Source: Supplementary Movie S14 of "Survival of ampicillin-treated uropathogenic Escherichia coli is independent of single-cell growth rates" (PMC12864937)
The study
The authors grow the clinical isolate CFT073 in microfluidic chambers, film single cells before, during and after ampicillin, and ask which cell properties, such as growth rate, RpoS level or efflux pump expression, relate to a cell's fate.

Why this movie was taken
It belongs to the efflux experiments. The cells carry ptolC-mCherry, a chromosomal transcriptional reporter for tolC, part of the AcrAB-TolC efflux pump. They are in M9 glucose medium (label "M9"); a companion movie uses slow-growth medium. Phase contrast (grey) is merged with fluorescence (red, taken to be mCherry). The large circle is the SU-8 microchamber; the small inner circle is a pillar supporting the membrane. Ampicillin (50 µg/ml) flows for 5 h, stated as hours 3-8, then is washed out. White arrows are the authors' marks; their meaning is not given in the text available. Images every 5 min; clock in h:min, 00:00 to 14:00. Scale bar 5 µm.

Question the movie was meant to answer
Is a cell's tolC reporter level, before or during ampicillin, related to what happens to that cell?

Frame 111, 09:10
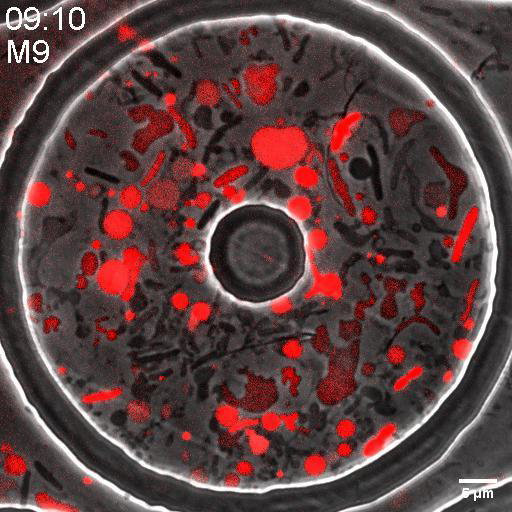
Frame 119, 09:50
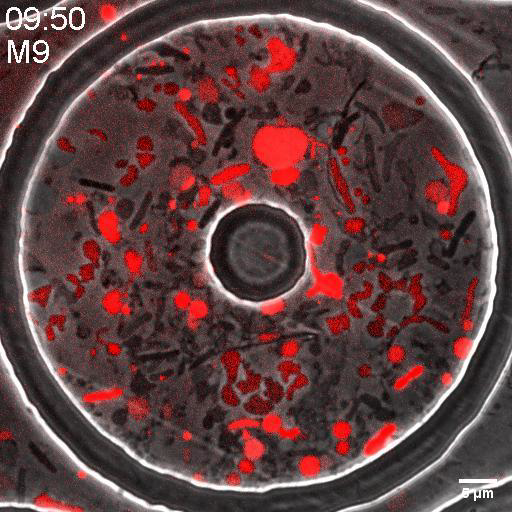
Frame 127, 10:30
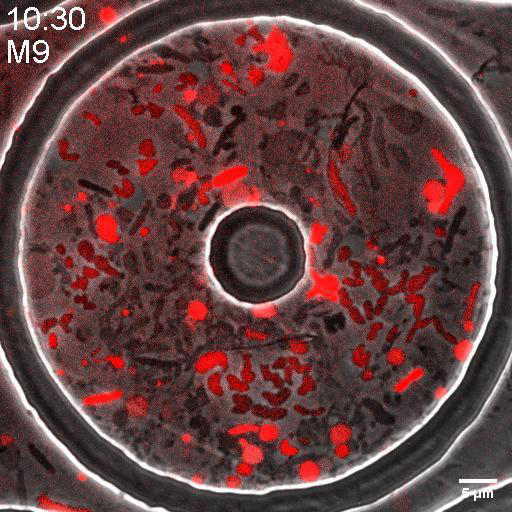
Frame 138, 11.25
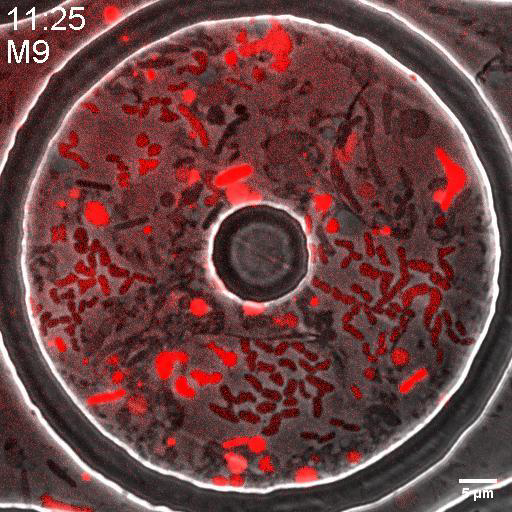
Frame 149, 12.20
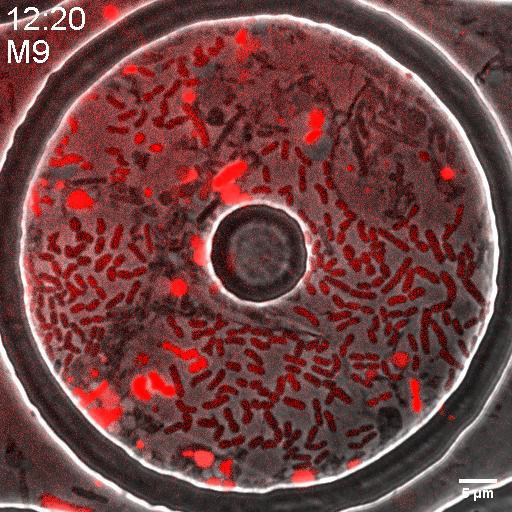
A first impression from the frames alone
Sister pieces of one dim body split into dividing-dim and undivided-bright states after the drug is gone, and one bright piece later divides and dims. Seen: fragments of the same body, at similar low reporter when they separate, diverge within about 30-60 min. Inner sisters divide and stay dim. Several at the cluster's edge become very bright and lobed, and the one with a bulb and tail later gives several moderately bright rods. Inference: the tolC reporter follows division and dilution state instead of being a fixed trait that sets fate. An alternative is that pieces inherit different amounts of DNA, wall or damage, and that stressed pieces induce tolC. This is a natural sister-controlled test of the movie's question.

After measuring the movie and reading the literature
Pieces of one drug-survivor diverge in reporter brightness
After ampicillin was washed out, one swollen bacterium with even brightness broke up: the two pieces from one half divided and stayed dim, while the three from the other half stalled or grew slowly and became about three times brighter.

The observation is real, but it is one branching event in one parent. Tests needed for cause and for tolC specificity (a constitutive colour in the same cells, DNA or wall markers, more parents) could not be run.

A swollen cell that lived through ampicillin is followed as one body until about 09:20. It cleaves into two halves and then five pieces. At frames 116-118, with regions still partly joined, reporter levels are alike, 51-60 at frame 118. By frame 119 the left half is already brighter, while its three pieces still touch. Over the next 55 minutes both right pieces double in area about every 50 minutes and stay at 45-59. All three left pieces grow slowly or not at all and reach 145-174. Saturation affects mainly piece A, and focus and phase show no imaging change. Cell height is unmeasured.

The first reader proposed that the reporter follows division and dilution. Dilution is visible: a second dividing body fell from 91 to 45 with a flat total, and one of four bright pieces, C2, fell from 168 to 104 when it grew, again without net gain late on (an earlier rise appears with a looser mask). But dilution is not enough for piece B, which gained about 80 units without growing, where the dividing sisters' rate predicts about 20-27. Signal gain per area was 3.5-5 times higher in bright pieces by point estimates, although the interval ends for B against D allow 1.7. Piece C divided once while brightening, so arrest and brightness are not strictly coupled.

Unequal inheritance of damage is the best explanation, inferred rather than seen. Position is a live rival: the bright pieces lie beside debris, and a giant neighbour on the other side lysed as the levels separated. Specificity for tolC is unresolved and partly contradicted: RpoS-mCherry is bright in arrested bodies in S12, and slow YFP fragments brightened modestly in S6, though one large YFP body stayed flat. None of three other movies repeats the strong sister split.

The paper says amoeboid survivors fragment and that only certain fragments regrow. Fig. 6 stops its reporter plots at washout; the S13 and S14 plots were read only as captions. Fang and Allison already describe ampicillin survivors dividing into healthy and damaged daughters, with damaged ones brighter for pbpG. What remains new is small: the tolC reporter, a fragmenting amoeboid parent, and one bright piece that regrows. It illustrates that post-drug reporter level was not a fixed property in this lineage.

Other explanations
1. Growth arrest without dilution, equal production, as sole cause (about 0.1): predicts equal gain per area; point estimates differ 3.5-5 fold, but interval ends for B against D allow about 1.7.
2. tolC-specific stress induction (about 0.3, compatible with the main reading): decisive test (constitutive colour in the same cell) cannot be run. For: one YFP body in S6 kept total 467k to 460k over frames 120-136 with little area change. Against: a small YFP family in S6 brightened 124 to 158 while growing slowly, and RpoS-mCherry is bright in arrested bodies in S12.
3. Thickness, display scaling or background artefact for most of the contrast (about 0.15): saturation, focus and phase give no support, but cell height is not measured and bright-cell halo enlarges A.
4. Different parent (under 0.05): tracking from frame 113 excludes it.
5. Position instead of inheritance (about 0.25): bright pieces lie on the debris side, and a giant neighbour on the D/E side lysed at 118-119, just when levels separate. One event cannot separate these.

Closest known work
Nearest: PMC10090945 (opened), Fang and Allison 2023, 'persister partitioning'. After ampicillin, single E. coli survivors (also a UTI isolate) divide into healthy daughters and slow, misshapen ones; damaged progeny have higher pbpG-GFP. After norfloxacin, recA-GFP falls in healthy cells while nonviable daughters stay bright and nondividing. Same: one survivor, unequal sisters, bright slow and dim fast. Left as new: tolC reporter, an amoeboid CFT073 parent, growth separated from signal gain in five pieces of one parent, and one bright piece that later regrows and dims.
PMC12074638 (opened), Umetani 2025: L-form-like ampicillin survivors fission and regain rod shape; no sister reporter divergence in passages read.
PMC2377270, PMC6181935, PMC5257004: not opened, search abstracts only. Bergmiller et al., cited by the source, not opened.

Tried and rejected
Second sister set in the right cluster: the tracker merged objects, so unused; by eye one piece brightens over frames 114-124 and is dark at 126. A and C segmentation leaks after frame 131, so fits stop at 130. The late A track follows a leftover piece after about 145. C2 total depends on the mask: the trimmed track is flat to falling from 138, but the looser mask with the tail (background about 45 assumed) rises from about 50k at frame 138 to about 78k at 148, then is about flat to 160; only the later flat part is used. The S6 upper-body track after 138 left the body and is unused. S15 gave no sister comparison from one sheet.

